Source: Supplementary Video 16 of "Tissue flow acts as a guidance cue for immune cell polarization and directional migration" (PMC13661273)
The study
The authors culture pieces of Xenopus laevis embryo, dissected at about stage 18 from the anterior ventral blood island, on fibronectin-coated dishes. Each explant has an ectoderm layer on top and, beneath it at the centre, mesoderm that gives rise to embryonic myeloid (EM) cells, early immune cells. They ask what controls how EM cells move.

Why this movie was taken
It is one of several perturbations aimed at the ectoderm's attachment and spreading. Left panel, control explant; right panel, explant with a translation-blocking morpholino against focal adhesion kinase ("FAK MO"), a cell-matrix adhesion molecule. Grey is transmitted light; magenta is the label in the EM cell lineage (most likely injected fluorescent dextran; the caption does not say). The clock runs from 00:00 to 17:50, read as hours:minutes, about 5 min per frame. Scale bars 200 µm.

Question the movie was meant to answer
How do the shape and extent of the explant, and the movement of the magenta EM cells, compare over time between control and FAK-morpholino explants?

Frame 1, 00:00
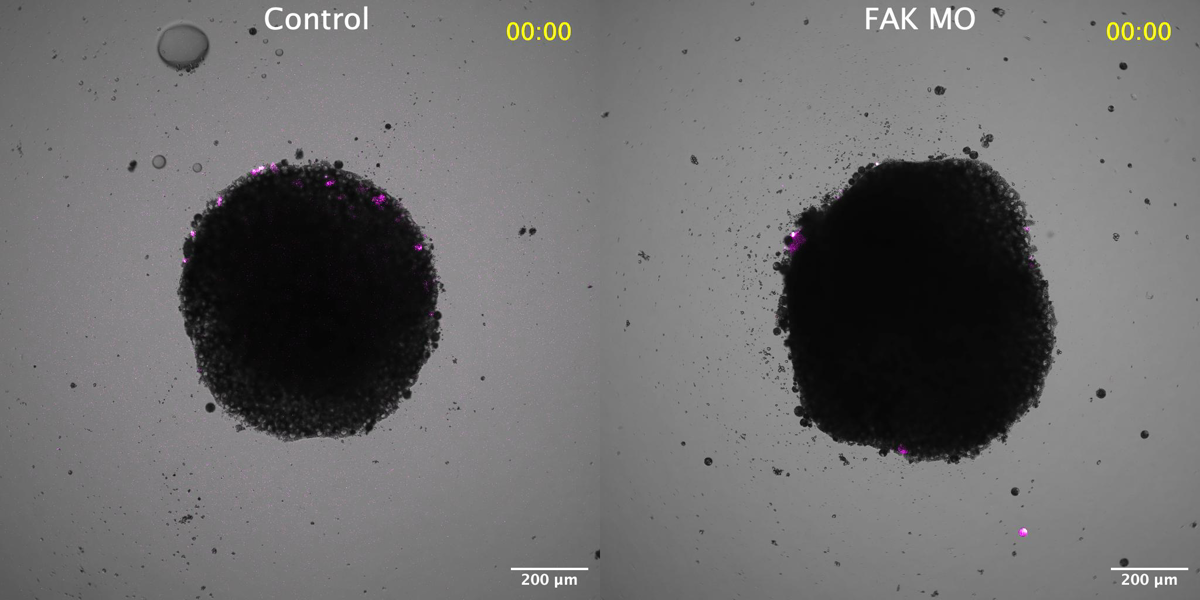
Each explant is a two-layered piece of anterior ventral blood island: an ectodermal sheet covers a central mass of mesoderm that gives rise to embryonic myeloid (EM) cells. On fibronectin, ectoderm of this kind normally grips the matrix through integrins, and its marginal cells extend protrusions and pull the sheet outward. FAK acts at those integrin adhesions, relaying signals that promote their turnover and cell spreading. Knocking it down therefore tests whether ectodermal attachment and spreading influence where EM cells go. A knockdown need not be complete: in earlier Xenopus work a FAK morpholino removed about half the protein by gastrula stages and more by tadpole stages [PMC3412797]. If the morpholino also reached the EM lineage, their own adhesion could be affected too, and this view alone could not separate the two.

At the start neither ectoderm has spread. Both explants are compact mounds, the control about 700 µm across and the FAK-morpholino piece larger, nearly 800 µm, so thick and yolk-filled that light barely passes through. The control has a thinner rim in which individual rounded cells are resolved, whereas the FAK-morpholino explant is opaque almost to its edge, with loose cells and fragments along one flank, probably dissection damage. Labelled EM-lineage cells show mainly at the margins, including a cluster on the FAK-morpholino explant, and one labelled cell or fragment already lies detached from it. The opaque tissue may hide others, so the visible number is not a count. These differences precede any spreading and are the baseline, not yet a FAK effect.

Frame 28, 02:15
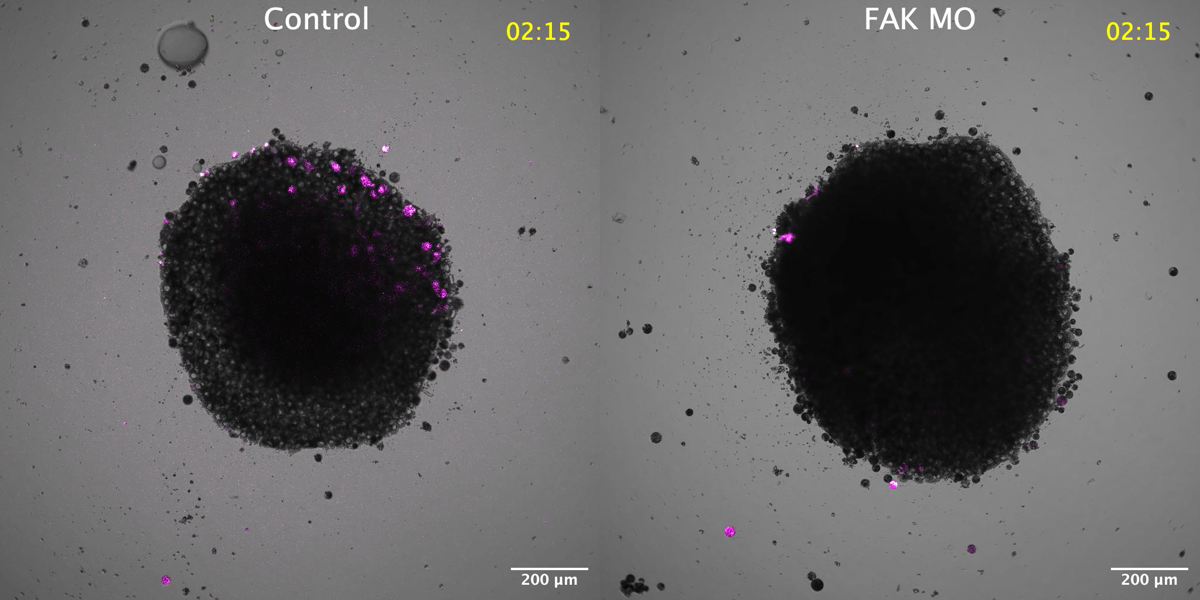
Both explants are flattening onto the fibronectin, but only the control has clearly thinned. Each outline grows steadily, by about 10–15% in diameter, so the FAK-morpholino tissue has not failed to enlarge. Control tissue has opened a broad translucent periphery in which individual cells are resolved, leaving a smaller opaque core, as expected if ectoderm is spreading outward from a central mass. The knockdown explant remains opaque almost throughout. Its early enlargement could reflect residual FAK, FAK-independent adhesion or passive settling of a thicker piece, and its thicker start still limits the comparison.

More labelled EM-lineage cells become visible in the control, along one sector of the rim and faintly deeper in. Thinning probably unmasks many of them, so this is not yet evidence of dispersal. The knockdown's marginal cluster stays in place and becomes more compact. Rounded cells collect around both margins, and isolated labelled cells shift abruptly before settling, which suggests shedding and drifting rather than crawling.

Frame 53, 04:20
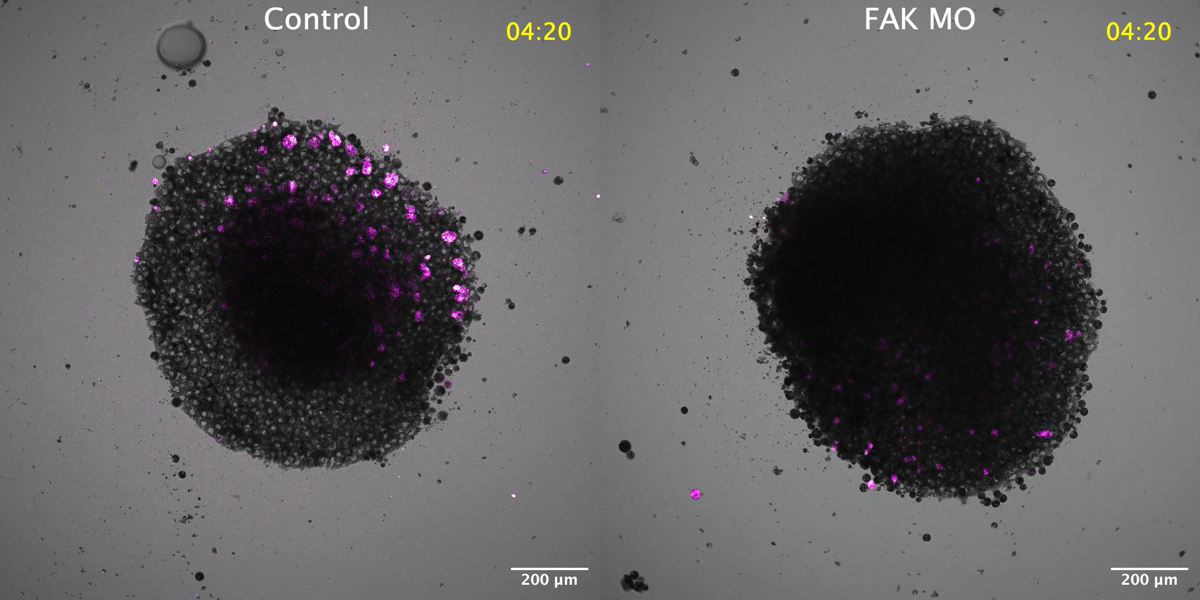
The knockdown explant is now thinning as well, but later and unevenly. Its ectoderm turns translucent along one flank and the adjoining end, leaving a large, off-centre opaque mass near the opposite margin, whereas the control keeps a broad, even periphery around a compact core. Both outlines widen steadily by a similar 10–15%, so this knockdown does not block early spreading. Residual FAK, FAK-independent adhesion or settling could still explain that.

Many dim labelled EM-lineage cells emerge in the knockdown where the tissue clears. This fits unmasking of cells already there, although some may also be moving outward. The knockdown's original marginal cluster dims intermittently, so its earlier compaction may have been partly changing visibility.

In the control, labelled cells near the rim largely keep their order and shift outward by roughly 50 µm, about as far as the edge advances. The expanding tissue is therefore probably carrying them, or they are keeping pace with it. More cells are resolved beside the core, still mostly in the same sector, so there is no clear independent dispersal yet.

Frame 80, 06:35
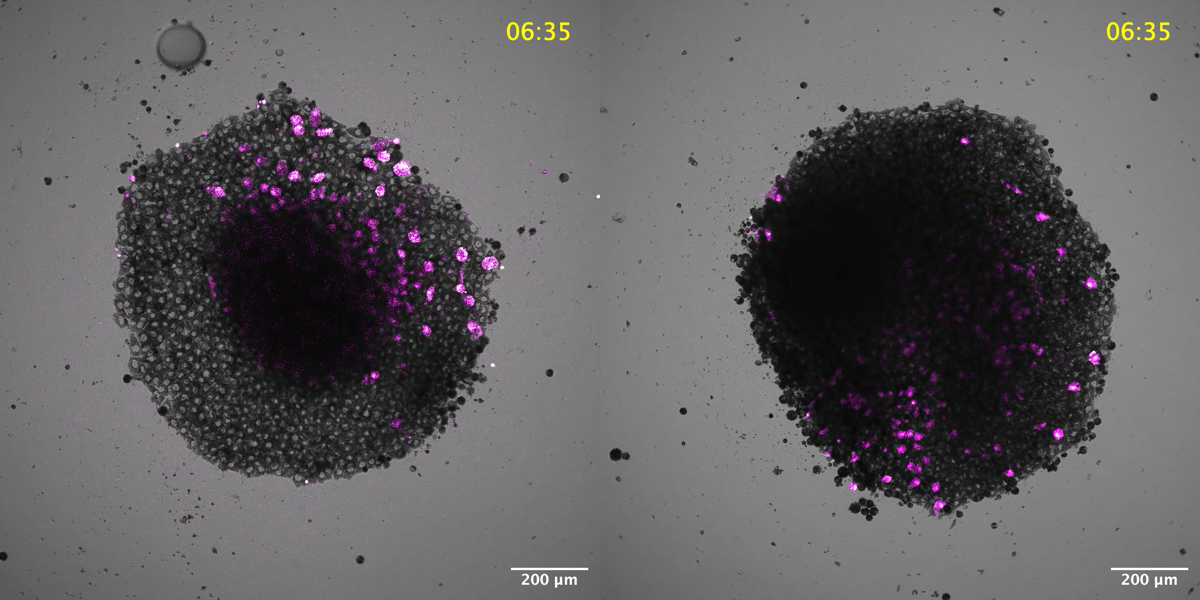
Both ectoderms keep spreading, and the control is now slightly ahead, widening by about 10% to roughly 1 mm across versus about 6% for the FAK knockdown. One explant per condition makes this only a hint that reduced FAK slows spreading. The control's opaque core shrinks only slightly, so growth is mostly in the thin periphery. The knockdown's thick mass recedes but remains pressed against one margin, where the edge advances little.

In the control, most labelled EM-lineage cells still hold their order and move out with the sheet. However, some beside the core change from rounded to elongated, and one labelled cell or small group appears to move away from it by tens of micrometres along a previously unlabelled sector. These are signs compatible with active crawling, although stretching by surrounding tissue could contribute.

Many more labelled cells brighten in the knockdown's clearing region, some in loose rows, and their gradual appearance in place favours unmasking. A few, however, clearly crawl. One travels about 100 µm in two hours and reaches the margin, closing most of its gap to an edge that moves only about half as far. Another moves about 80 µm while putting out short protrusions, then turns sideways. EM cells are therefore not confined to the thick mass, and reduced FAK has not abolished their motility.

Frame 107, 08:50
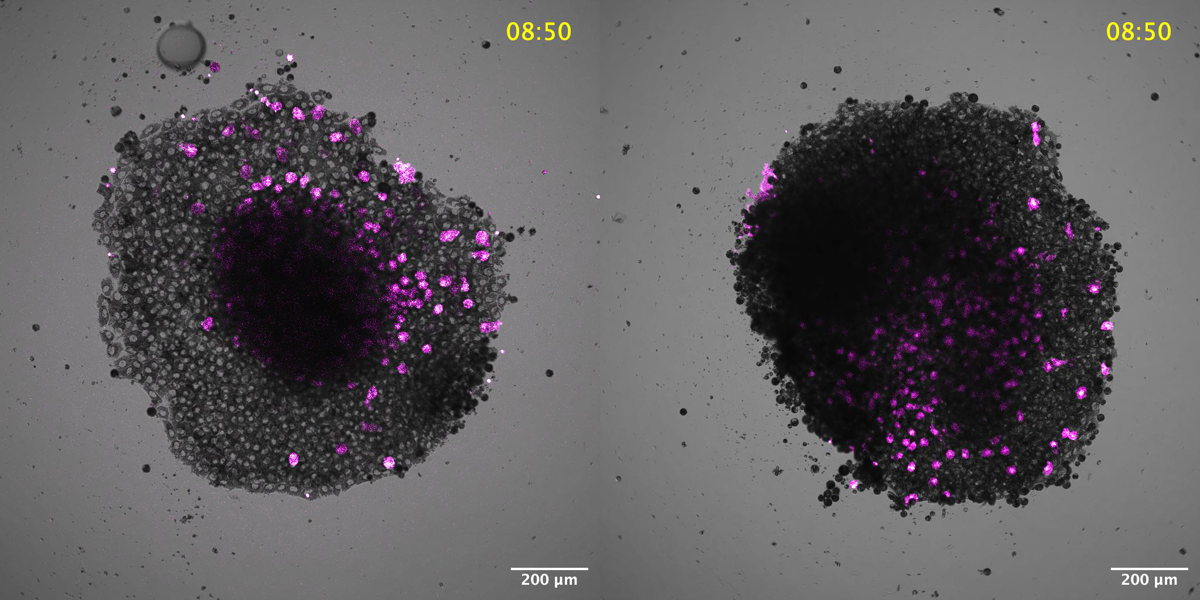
EM cells now crawl independently of the ectoderm in both explants. In the control, at least two emerge from the previously unlabelled side of the core, elongate along their path and move toward the rim. One covers roughly 150 µm in about 1.5 h, fastest at first, then slows and rounds up before reaching an edge that itself advances only about 30 µm. This strengthens the earlier hint of crawling, because carriage by the sheet cannot explain it. Most labelled cells still travel little, and many collect beside the core. The ectoderm widens by about 6% overall and its margin becomes lobed, so its parts probably no longer spread in step.

The FAK-knockdown ectoderm enlarges by less than 3%, and its opaque mass stays against one margin. Many labelled cells brighten progressively within the thinned half, so unmasking explains most of the change there. But in the thin periphery one labelled cell elongates, sends out protrusions and travels about 150 µm toward the margin in just over 2 h, while the edge ahead of it advances less than 50 µm. That path is comparable to the control's, so reduced FAK does not prevent EM crawling here. The remaining thickness could hide other moving cells.

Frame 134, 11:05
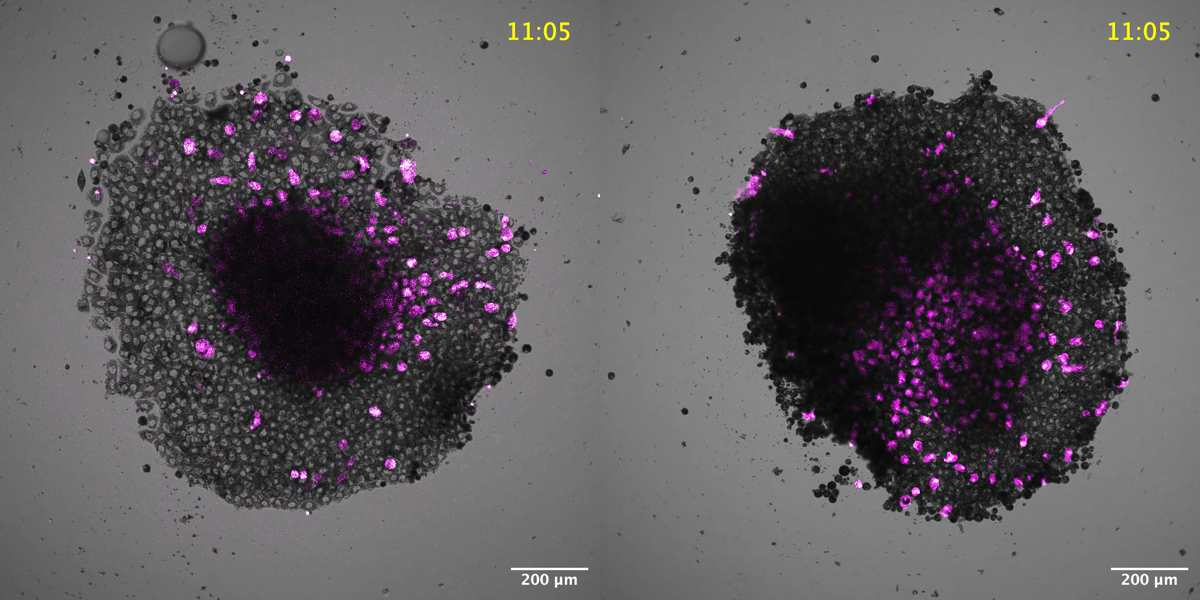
The control ectoderm is still spreading, but parts of its margin are now coming apart. It widens by roughly 7%, and gaps open between edge cells on the side with few EM cells. Outward traction there may be exceeding cell–cell adhesion, although local loss of cohesion or cell death could look similar. EM crawling continues: one labelled cell emerges beside the core around 10:15 and travels about 90 µm toward the rim in 50 min, and several others elongate near the core. One rounded cell near the rim becomes two side by side from about 10:35, probably by division, so new EM-lineage cells may also arise outside the core. Most still remain close to it.

The FAK-knockdown sheet grows by a few percent and clears further, but the opaque mass stays against one margin. Many more EM cells brighten within the clearing tissue, mostly in place, so unmasking still dominates. Other cells in the thin periphery move: at least two travel about 95 µm toward the rim, well beyond the 20–50 µm edge advance there. The cell that had crawled to the margin now extends a thin process beyond the ectoderm. Reduced FAK therefore leaves EM cells able to protrude and crawl, and the knockdown explant mainly differs in how little thin territory they have to cross.

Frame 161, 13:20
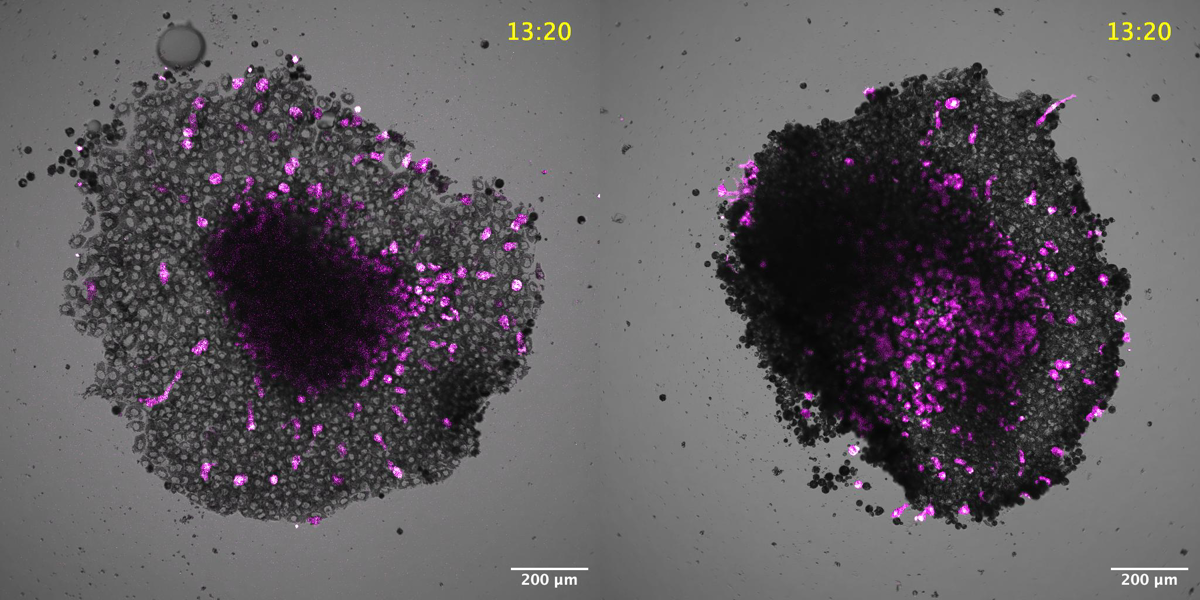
The two explants now diverge: the control ectoderm is still spreading, while the FAK-knockdown sheet stops gaining ground and probably starts to lose it locally. The control widens by about another 6%. Labelled EM cells now populate its formerly sparse flanks, several elongated along core-to-rim paths. After about 12:35 two of them elongate, move outward in file and meet end to end, making a streak more than 100 µm long. Such shapes fit crawling under or within the thin sheet, and dispersal is no longer confined to one sector, although many cells remain beside the core.

The knockdown's diameter is almost unchanged. Its margin draws inward in places, pulling away from the loose cells along one flank, and darkens in others, suggesting contraction and re-thickening where adhesion cannot hold tension. Overlying loose cells could also darken it. Unmasking has slowed, and much of the central EM population stays crowded. Yet individual EM cells still leave the thick region: one crawls about 120 µm into the thin periphery in 1 h 40 min, toward a rim that does not advance. The marginal cell's process lengthens from about 80 to 120 µm as its tip pushes out over the dish; the edge beside it hardly moves, so this is real protrusion rather than exposure by retraction.

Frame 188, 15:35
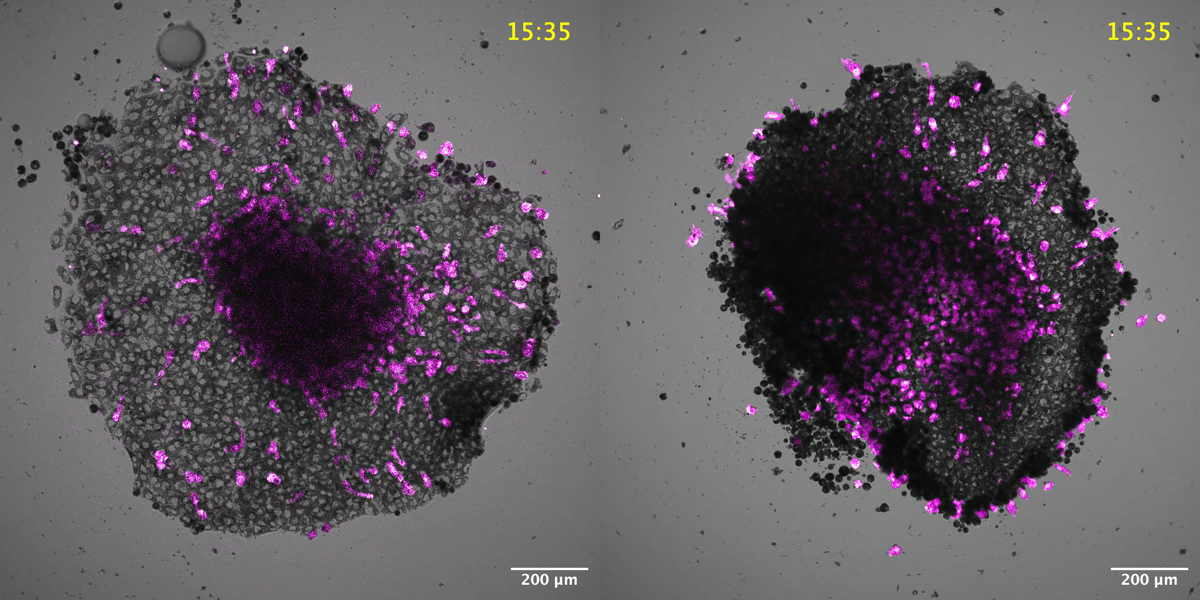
The control ectoderm keeps spreading at its earlier pace (about 6% wider), while embryonic myeloid cells disperse through more of it. Labelled cells fringe more of the core, and many in the periphery elongate, often along core-to-rim paths. Two components of movement can be separated. Individual cells shift relative to the surrounding tissue at a median of about 20 µm/h, so they are crawling, but in mixed directions. Their typical outward drift of about 12 µm/h is close to that of the sheet itself, so carriage probably supplies most of the net outward spread, with a few cells making long runs of their own.

The FAK-knockdown ectoderm scarcely enlarges overall, and its margin thickens into a dark band around the thinned region, strengthening the case for local contraction or cell rounding. Its EM cells move relative to the tissue about as fast as the control's: the clear strip inside this band loses labelled cells while more gather along the margin, which suggests outward movement. Some now leave. One rounded cell moves along the edge from about 13:45, then out over bare dish, advancing steadily for nearly 200 µm until it leaves view by about 15:15. By 15:35 two more lie beyond the same edge, one after stretching out and detaching. Steady, curving paths favour crawling over drift. The central population stays crowded, and a labelled strip brightening along the loose-cell flank may be either arrival or unmasking. The FAK knockdown thus limits the ectodermal territory more clearly than EM motility itself.

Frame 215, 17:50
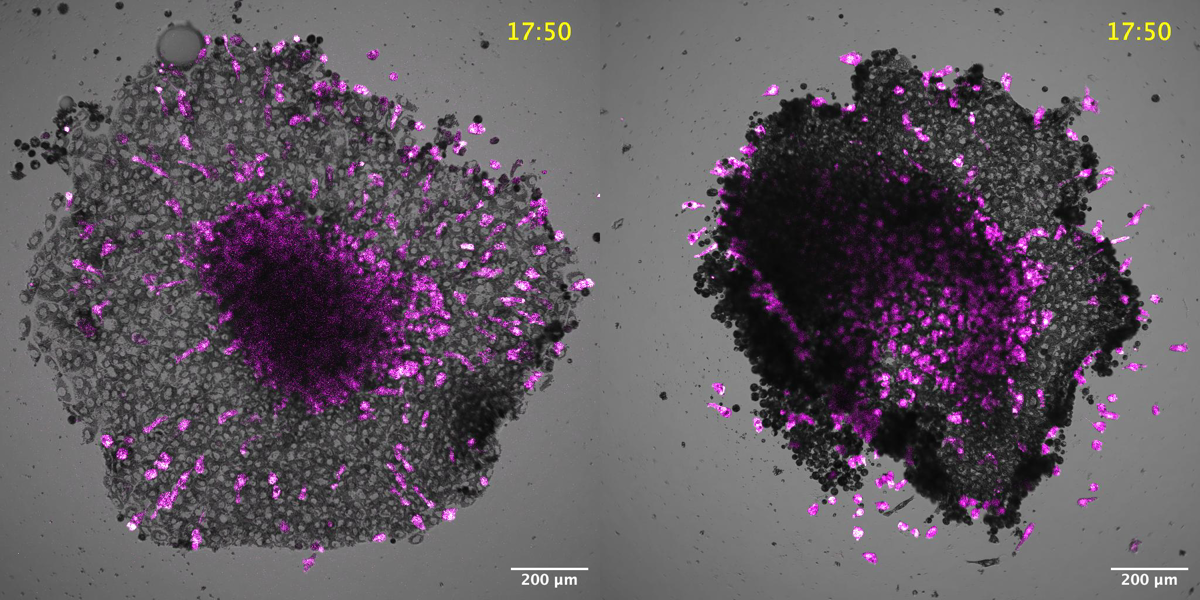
The control ectoderm is still spreading, about 12% wider along one axis and roughly half that or less along the other. EM cells disperse beneath or within it in nearly every sector, many elongated along core-to-rim paths. Only a few pass its margin, while the core, still crowded with EM cells, continues to supply or reveal more.

The FAK-knockdown ectoderm retracts locally: one flank recedes by up to roughly 80 µm behind a dark, rounded rim, while neighbouring lobes push out slightly. Weak adhesion that cannot balance tissue contraction would explain this. EM cells outside the sheet rise from about ten to two dozen or more. Retraction strands some, but others cross the margin themselves: one elongated cell passes through the rim and moves about 110 µm in some 1.5 h. A few unlabelled spindle-shaped cells also spread on the bare dish, so some non-EM or unlabelled cells can still attach there.

Knockdown EM cells thus are able to leave the ectoderm, though most remain crowded centrally. In this pair, FAK loss mainly limits ectodermal spreading and alters where EM cells disperse; any FAK role within EM cells remains unresolved.

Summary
Ectoderm that grips fibronectin spreads into a thin sheet over the mesodermal core, and embryonic myeloid (EM) cells disperse across the territory it creates. Both explants begin as opaque mounds. The control thins by 02:15, carrying peripheral EM cells outward and unmasking others. From about 06:35, and clearly by 08:50, some EM cells also crawl independently from the core. The sheet keeps a nearly steady pace, and its outward flow probably accounts for much of the cells' net spread, while individual cells crawl within it in mixed directions. By 17:50 the control has nearly doubled in diameter (about 1.9 times), with elongated EM cells in nearly every sector, while its core stays compact and crowded.

FAK normally supports integrin adhesion turnover and spreading. The knockdown ectoderm enlarges almost as fast at first, but thins late and unevenly, slows from about 06:35, nearly stalls after 11:05, and then thickens or retracts at parts of its margin. It ends about 1.5 times its starting diameter, probably because weakened adhesion cannot balance tissue contraction. Most of its EM cells become visible in place at first, but some crawl 80–150 µm from as early as 04:20–08:50. Later more reach the margin, and by 17:50 two dozen or more lie outside, left by retraction or by crawling out.

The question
The movie answers partly. For shape and extent, the difference is clear in this pair: the control forms a broad, thin sheet around a central core, whereas the FAK-knockdown explant stays smaller, thicker and irregular (compare 08:50, 13:20 and 17:50). For EM movement, control cells disperse widely within the ectodermal territory, while knockdown cells stay largely crowded centrally, yet more end up outside the sheet (17:50). Where cells can be followed in the thin periphery, their speed relative to the tissue is similar in the two explants, about 15–20 µm/h, so the difference lies more in the territory than in motility. The movie cannot show whether spreading drives dispersal, or whether FAK acts within EM cells. Tissue opacity, unequal starting thickness and one explant per condition limit the comparison.

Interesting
1. From 13:20 elongated EM cells tend to lie along core-to-rim paths in both explants: about half point within 30° of outward, against a third expected by chance, and no such bias is detectable from 06:35 to 11:05. Because the stalled knockdown shows it too, continued ectodermal spreading is not required; aligned matrix, mutual repulsion or crowding from the core could orient them. The bias is fairly certain but moderate, and its cause is unknown. Cell tracking, fibronectin imaging and laser cuts in the ectoderm would help.

2. Few control EM cells pass the ectodermal edge, whereas many knockdown cells lie on bare dish, some after visibly crawling out. Intact ectoderm may retain them, or a closer, stalled edge may simply be easier to reach. Confidence in the exits is high, in the reason low. Mosaic explants with FAK-depleted ectoderm over normal mesoderm, and the reverse, plus tracking relative to the edge, would separate these.

3. One control flank stays dark and thick and advances only about 100 µm from 08:50 to 17:50, against roughly 140–220 µm along most of the margin, leaving a concave notch. Local thickness or cell rounding may therefore impede spreading even with normal FAK. I am confident of the lag, but not its cause; damage is possible. Thickness-matched explants, with adhesion and cell-death markers, would test this.

